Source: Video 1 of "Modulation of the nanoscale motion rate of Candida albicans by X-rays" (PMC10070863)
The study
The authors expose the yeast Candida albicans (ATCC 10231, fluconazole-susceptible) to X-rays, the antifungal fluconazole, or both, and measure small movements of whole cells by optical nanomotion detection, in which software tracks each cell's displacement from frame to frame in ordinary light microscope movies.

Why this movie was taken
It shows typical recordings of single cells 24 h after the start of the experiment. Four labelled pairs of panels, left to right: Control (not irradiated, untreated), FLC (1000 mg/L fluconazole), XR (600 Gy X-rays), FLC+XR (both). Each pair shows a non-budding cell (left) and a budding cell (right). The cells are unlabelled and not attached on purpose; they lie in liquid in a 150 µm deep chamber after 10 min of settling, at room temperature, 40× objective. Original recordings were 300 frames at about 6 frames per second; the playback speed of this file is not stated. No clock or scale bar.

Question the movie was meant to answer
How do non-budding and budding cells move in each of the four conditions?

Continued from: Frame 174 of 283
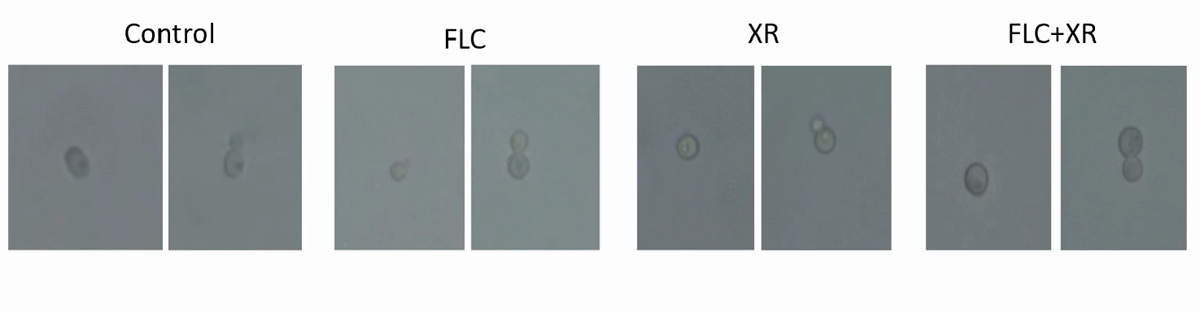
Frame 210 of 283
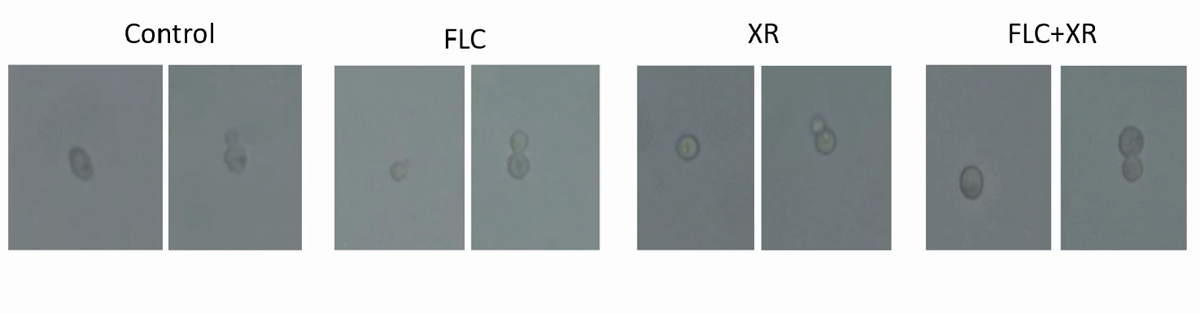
The non-budding doubly treated cell now travels farthest, creeping sideways and slightly downward by about a quarter of its width, mostly in the later part, and turning a little more upright. Its image then stops changing near frame 207, so its recording has probably ended. Over the same interval the non-budding control shifts less, reversing their earlier order. One cell's short track therefore cannot rank the treatments: thermal motion is irregular, and the doubly treated cell's mostly one-way creep also resembles slow drift, which metabolic failure would not stop.

The control oval gradually looks longer again and its inclusion becomes distinct. Growth is far too slow for this, so the end that tipped out of focus has probably swung back, supporting the tilt proposed earlier. The control pair turns through almost twenty degrees: the bud swings to one side while the mother edges upward and slightly the other way, as a rigid pair turning about a point near its neck would do. The mother's inclusion ends close against one flank, so the pair has probably also rolled about its long axis.

Both fluconazole images are frozen, their clips having ended, so they say nothing about the drug here. The doubly treated pair, which is still playing, barely changes. The irradiated cells move only slightly, in one direction, with small changes in internal contrast.

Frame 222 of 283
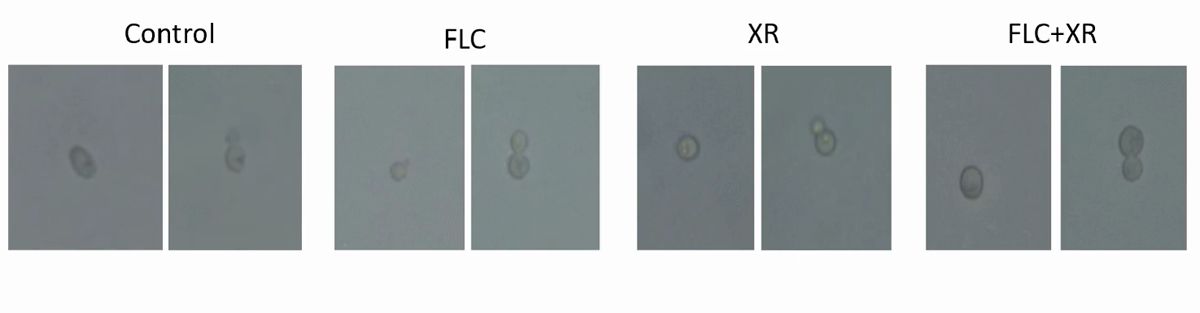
The non-budding control cell makes the only clear move, turning as a rigid body: its oval leans about eight degrees further over, mostly in the later part, while its centre shifts by less than about a tenth of its width. Its inclusion swings the same way as the long axis, so it is probably carried round with the whole cell, with no sign here of separate transport through the cytoplasm. If the film keeps the original frame rate, this takes about two seconds, and thermal torque could turn a cell this size that far.

The non-budding doubly treated cell's image is now completely frozen after its long creep. This is a stopped recording rather than a pause in the cell, so it neither weakens the drift explanation nor shows that metabolism has failed. Both fluconazole images are stopped in the same way.

The control pair swings back by a few degrees. The doubly treated pair, still playing, sways by about two degrees and returns, and the irradiated cells edge a very small distance further in the direction they were already going.

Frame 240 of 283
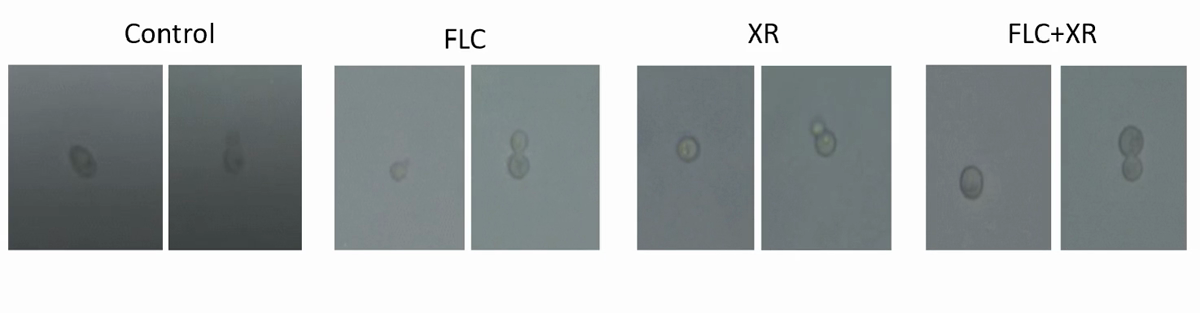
The two irradiated cells are the only treated cells still being recorded at the end of this interval, and they only edge a few hundredths of a cell width further in their usual direction. The doubly treated pair stops changing near frame 225, as its single counterpart and both fluconazole cells already had, so those four are stopped images and their stillness carries no information about metabolism.

The two controls can no longer be read for activity either. A dark shade falls over the non-budding control and then over the control mother and bud, in the order their recordings were started. It spans the whole panel, so it is probably the player's overlay at the end of each clip, not a loss of contrast in dying cells. Before it, the control pair keeps its neck and turns a few degrees more upright, with only a marginal sideways shift.

The fluconazole and doubly treated recordings each ran for about a hundred frames, and the control recordings for about two hundred and twenty. Undirected motion spreads further with time, so total wandering must be compared over equal durations before any difference is credited to fluconazole or X-rays.

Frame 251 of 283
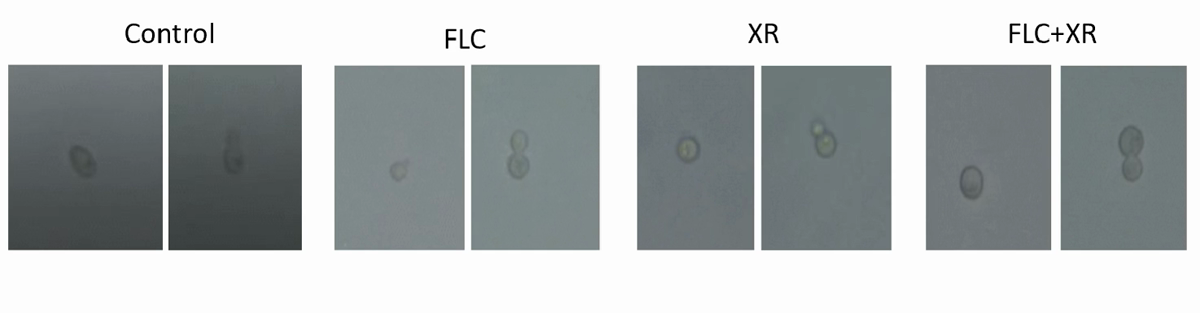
Only the irradiated cells are still being recorded, and they add very little: both edge a few hundredths of a cell width further the same way, with the mother and bud keeping their spacing and angle. So slow and straight a creep, shared by two separate recordings, fits drift of the liquid or the view better than either thermal wandering or a metabolic push, and it does not show whether X-rays changed activity.

The other six images are stopped. The control pair stays fixed under the dark overlay, and the fluconazole and doubly treated cells are just as still without one, so none of this stillness is that of a cell losing metabolism.

The single fluconazole cell's small lobe still sits on its upper flank, but in a frozen picture it could not do otherwise. The only live evidence remains the roughly ten frames in which it appeared and moved along with the cell. A loose fragment alongside is therefore not excluded, and whether this cell is truly non-budding stays open.

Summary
*Candida albicans* cannot swim, so loose cells move through thermal jostling, drift and possibly forces from their own metabolism. The recordings start one after another and also stop at different times. The non-budding control rocked from about frame 10, swung through some 40° by frame 45, made its largest excursion during frames 137–174 and turned again by frame 222. The control mother and bud turned and rolled together as one rigid body, swinging about 30° between frames 129 and 210. The single fluconazole cell crept over half its width before its image froze near frame 130, showing a small lobe in its last ten live frames; its budding counterpart shifted about a third of a width and froze near frame 149. Both irradiated cells crept in nearly straight lines by about a third of a cell width, with very little jitter. The doubly treated single cell moved about half its width, then froze near frame 207; its budding counterpart scarcely moved before freezing near frame 225. No cell visibly grew, divided, separated or lysed. Overlays covered both controls by frame 241.

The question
The movie answers this partly. Over about five film frames, both controls and the single fluconazole cell typically shift 7–9% of a cell width, the fluconazole pair and the doubly treated single cell 4–5%, and both irradiated cells and the doubly treated pair only 1–2%. A free 5 µm body would shift nearly a tenth of its width thermally in that time (about 0.6 s by the player's time marks), so the controls need no metabolic push. The quietest cells move less than free bodies should, probably because the floor holds them. Budding cells move as joined units and are not consistently slower. Later work from this field reports that X-rays, alone or with fluconazole, compromised *C. albicans* nanomotion (PMC11350713); the irradiated cells here fit that, the doubly treated single cell does not clearly. With one cell per category, no dead-cell reference and unequal clips, the conditions cannot be ranked. The time marks suggest clips of about 27 s for control and X-rays but 13 s for both fluconazole conditions, so playback speeds may differ too.

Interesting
The "non-budding" fluconazole cell shows a lobe from about frame 121. It may be a bud revealed by rotation, attached material or a nearby fragment; it is seen live for only about ten frames, so my confidence that it is a bud is low. Z-stacks with a chitin stain such as calcofluor white would show a bud neck.

Both irradiated recordings creep slowly the same way with almost no sideways wander. Cells resting on the floor while the view drifts is most likely; slow flow is possible, and a loss of activity alone would not remove thermal jitter. I am moderately confident. Tracking fixed beads and killed cells in the same field would separate drift, adhesion and metabolic loss.

Both fluconazole conditions show a bud nearly as large as its mother. This could reflect delayed separation, and in the doubly treated pair also a DNA-damage arrest, but selection or ordinary late budding would look the same; my confidence is low. Counting bud sizes in many cells, with nuclear and septum staining, would separate these.

